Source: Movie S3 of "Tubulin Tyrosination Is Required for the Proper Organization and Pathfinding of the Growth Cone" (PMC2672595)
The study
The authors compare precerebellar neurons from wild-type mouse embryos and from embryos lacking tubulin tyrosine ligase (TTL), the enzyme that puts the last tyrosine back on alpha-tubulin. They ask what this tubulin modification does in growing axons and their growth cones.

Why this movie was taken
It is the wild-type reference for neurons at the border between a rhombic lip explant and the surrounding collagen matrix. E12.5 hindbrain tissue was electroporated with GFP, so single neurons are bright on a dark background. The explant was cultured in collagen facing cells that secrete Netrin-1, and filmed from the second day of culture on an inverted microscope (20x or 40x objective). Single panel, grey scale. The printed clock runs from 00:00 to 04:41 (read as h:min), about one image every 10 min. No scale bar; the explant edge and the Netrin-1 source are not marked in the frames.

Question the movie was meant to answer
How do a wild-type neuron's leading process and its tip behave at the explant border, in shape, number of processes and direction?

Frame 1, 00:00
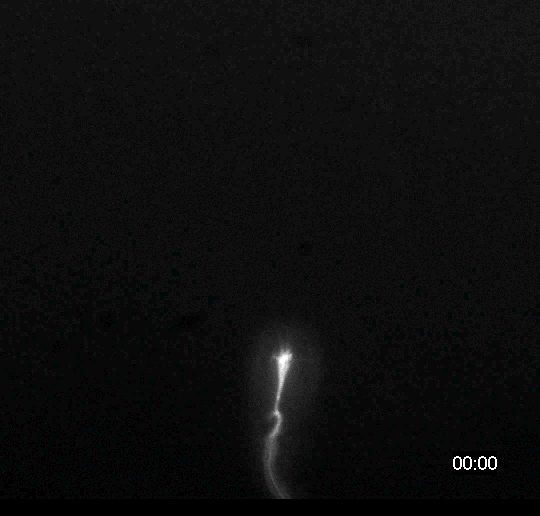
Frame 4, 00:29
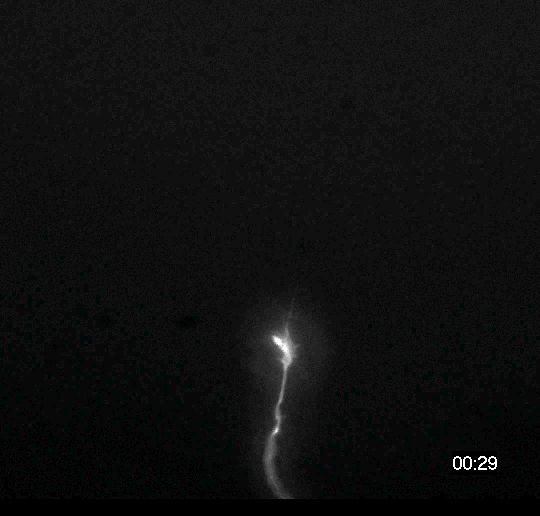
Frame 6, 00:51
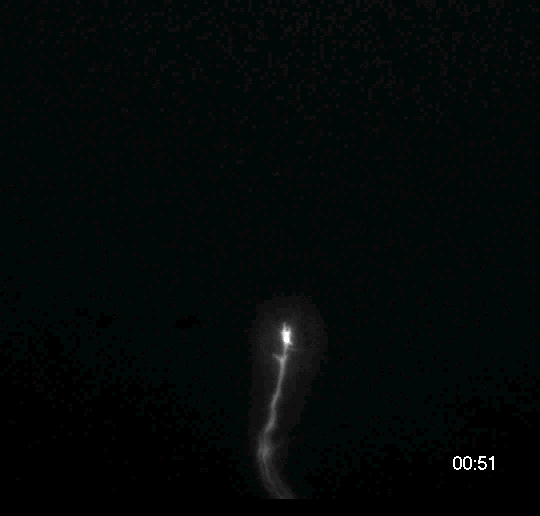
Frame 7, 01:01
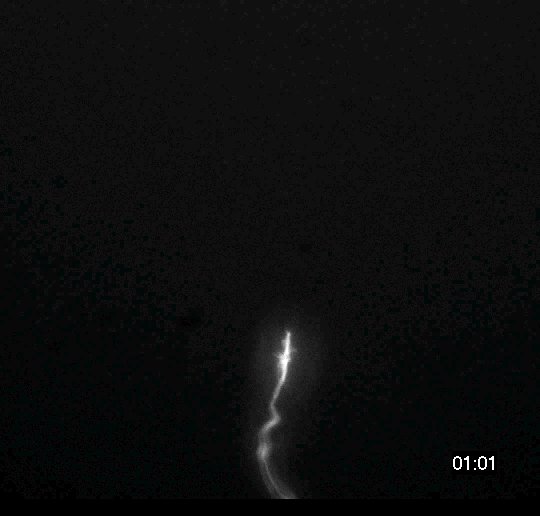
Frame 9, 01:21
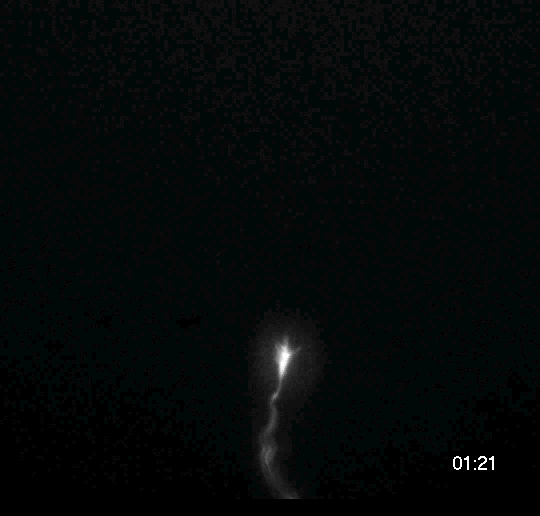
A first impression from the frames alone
One pair of lateral attachment sites seems to be used through the whole movie: the cone stalls and rebuilds there for over two hours, then leaves it as a fixed node in the shaft. Seen: the notes treat the spur of 00:39-00:51 and the spur seen from about 02:01 as separate items. By eye on the contact sheets, they occupy nearly the same place, which is also where the cone's inner-side protrusion sits at 00:00-00:09. On the opposite flank, fine filaments reappear at a similar level (for example 00:51, 01:11, 01:21, 01:51, 02:01, 02:21), and that level later becomes the bend and knob (02:41-04:41). After the forward step at 00:39 fails, the cone draws back to this level and rebuilds there until about 02:31. Inference: the neuron may hold, or repeatedly recapture, a fixed matrix address that catches the retreat, sets the pause and later fixes the bend. In that case the early stall reflects local adhesion more than undirected search. Alternatives: the recurrences are chance because the cone simply stays there, or a collagen fibre physically blocks it. Identity of the protrusions cannot be followed through frames where bright cytoplasm covers the site.

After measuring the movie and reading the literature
Paused growth cone leaves a fixed side spur
In one filmed mouse nerve fibre, a small side spur appears at nearly the same spot before, during and after a two-hour pause of the growing tip, and stays there as a fixed node after the tip has moved on.

The first reader proposed that a growth cone's two-hour pause was tied to one pair of lateral attachment sites, used from start to finish and then left as a node in the shaft. What would prove that (drift against collagen, an adhesion marker, the spur's continuity while bright cytoplasm hides it, cutting the spur) cannot be tested in these files. Everything below rests on one neurite.

The positional half holds for the inner flank. The left protrusion lies at median y=355 px before frame 17 and 354 px after, and early and late tips agree within about 7 px. In 4 of the 5 frames with the cone ahead it was detectable at this level (353-359 px); in frame 4 it was below threshold. Across frames 1-16 its level did not follow the cone (slope 0.08; shuffled-offset P 0.0001-0.002). Against this, mean profiles in image and cone coordinates are equal, the strongest left protrusion lies elsewhere in frames 3-4, and serial dependence makes the P values optimistic. The outer flank is weaker: its spikes partly follow the cone (slope 0.66) and vanish at the site in frame 5, although the spike of frames 13-16 becomes the bend and knob. Recurrence at one place is seen; one persistent structure is not.

The causal half is untested. The retreat ended on the site, once. The spur is there both while the cone stalls and after it leaves, so its presence alone does not hold the cone back. A simpler reading covers both pauses of this neurite (2 of 2): a second spur, at y=294, stayed within 1 px SD beside the next pause. Paused cones may leave lateral protrusions that remain fixed. Whether pause or spur came first is not shown, and attachment to collagen is inferred.

The context also needs correcting. The file called Movie S3 shows the neurite of Fig 5C, in collagen; s005 shows the border neurite of Fig 6A. The files seem permuted, so this is probably no border stall. Fig 5C and its drawing include the bumps, but the text read says wild-type axons never branched. Among three other movies, only TTL-/- file s008 shows something similar, a bend with a side branch nearly in place; wild-type s005 shows no resolved spur.

That paused points keep growth cone remnants, which precede branches, is established (PMC8440873), and adhesion patches can arrest retraction after cutting (PMC7815929). What is left is one example in three-dimensional collagen: a new case of a known kind.

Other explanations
(1) A persistent address that catches the retreat and sets the pause (the first reader's causal form), about 0.10. For: retreat f5-f12 ends at the site; left spur visible ahead of the return at f5-6. Against: 1 event; the proximal shaft is wavy, so load on the site is unclear; the cone leaves with the spur still there. (2) Collagen fibre or obstacle blocking or deflecting the cone, about 0.15. For: both flanks converge at one level and the shaft bends there. Against: the tip had already passed it at f4-6; collagen is not visible, so not excluded. (3) Chance, protrusions following the cone's flanks, about 0.08 for the left spur. For: lab and cone profiles equal, cone at the site in most of f1-12. Against: slope 0.08, shuffle P 0.0001-0.002. Not excluded for most right-hand spikes. (4) Compression or display artefact, about 0.01 for the left spur: it is sharp in many frames and the early control level is empty. (5) Sample drift, about 0.01: unmeasured in f1-16; would have to restore the site by coincidence.

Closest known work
Nearest opened: PMC8440873 (passages), a review stating that axons pause intermittently and that paused points contain remnants of growth cone components which act as precursors of branch sites (citing Szebenyi et al. 1998). Same: the pause site stays marked after the cone leaves. Left as new: only the example, in 3D collagen and a wt precerebellar neurite, with the spur visible before the retreat and at the same level after it; no mature branch. PMC6793021 (Szebenyi 1998; tried, not available): title only. PMC7815929 (passages): axon retraction after cutting is temporarily arrested by NCAM adhesion patches; same idea of adhesion catching a retreat, differs in injury and in having marked adhesions. PMC3012734 (passages): aligned filopodia stable for hours, non-aligned shaft filopodia unstable; here a lateral spur persists. PMC3283487 (opened by word search, no match).

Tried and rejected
Drift correction on dark specks: probably camera dust, not usable for the sample. Mean flank profiles in lab, cone and tip coordinates: left equal in lab and cone (not supportive), right higher in lab although its regression follows the cone. Automatic tracking of the right knob after f17: noisy, SD 16.6 px; gridded images used instead. Cone centroid at f29 (322) is a thresholding error from a saturated shaft; ignored. In s008 a second, proximal bend matched poorly and 24-27 px away at f64-68 (scores 0.51-0.53), so it was not stable or not tracked; the background template was too weak (0.4-0.57) to correct drift. Ten searches: no paper on re-use of one spur by a returning cone among the results.

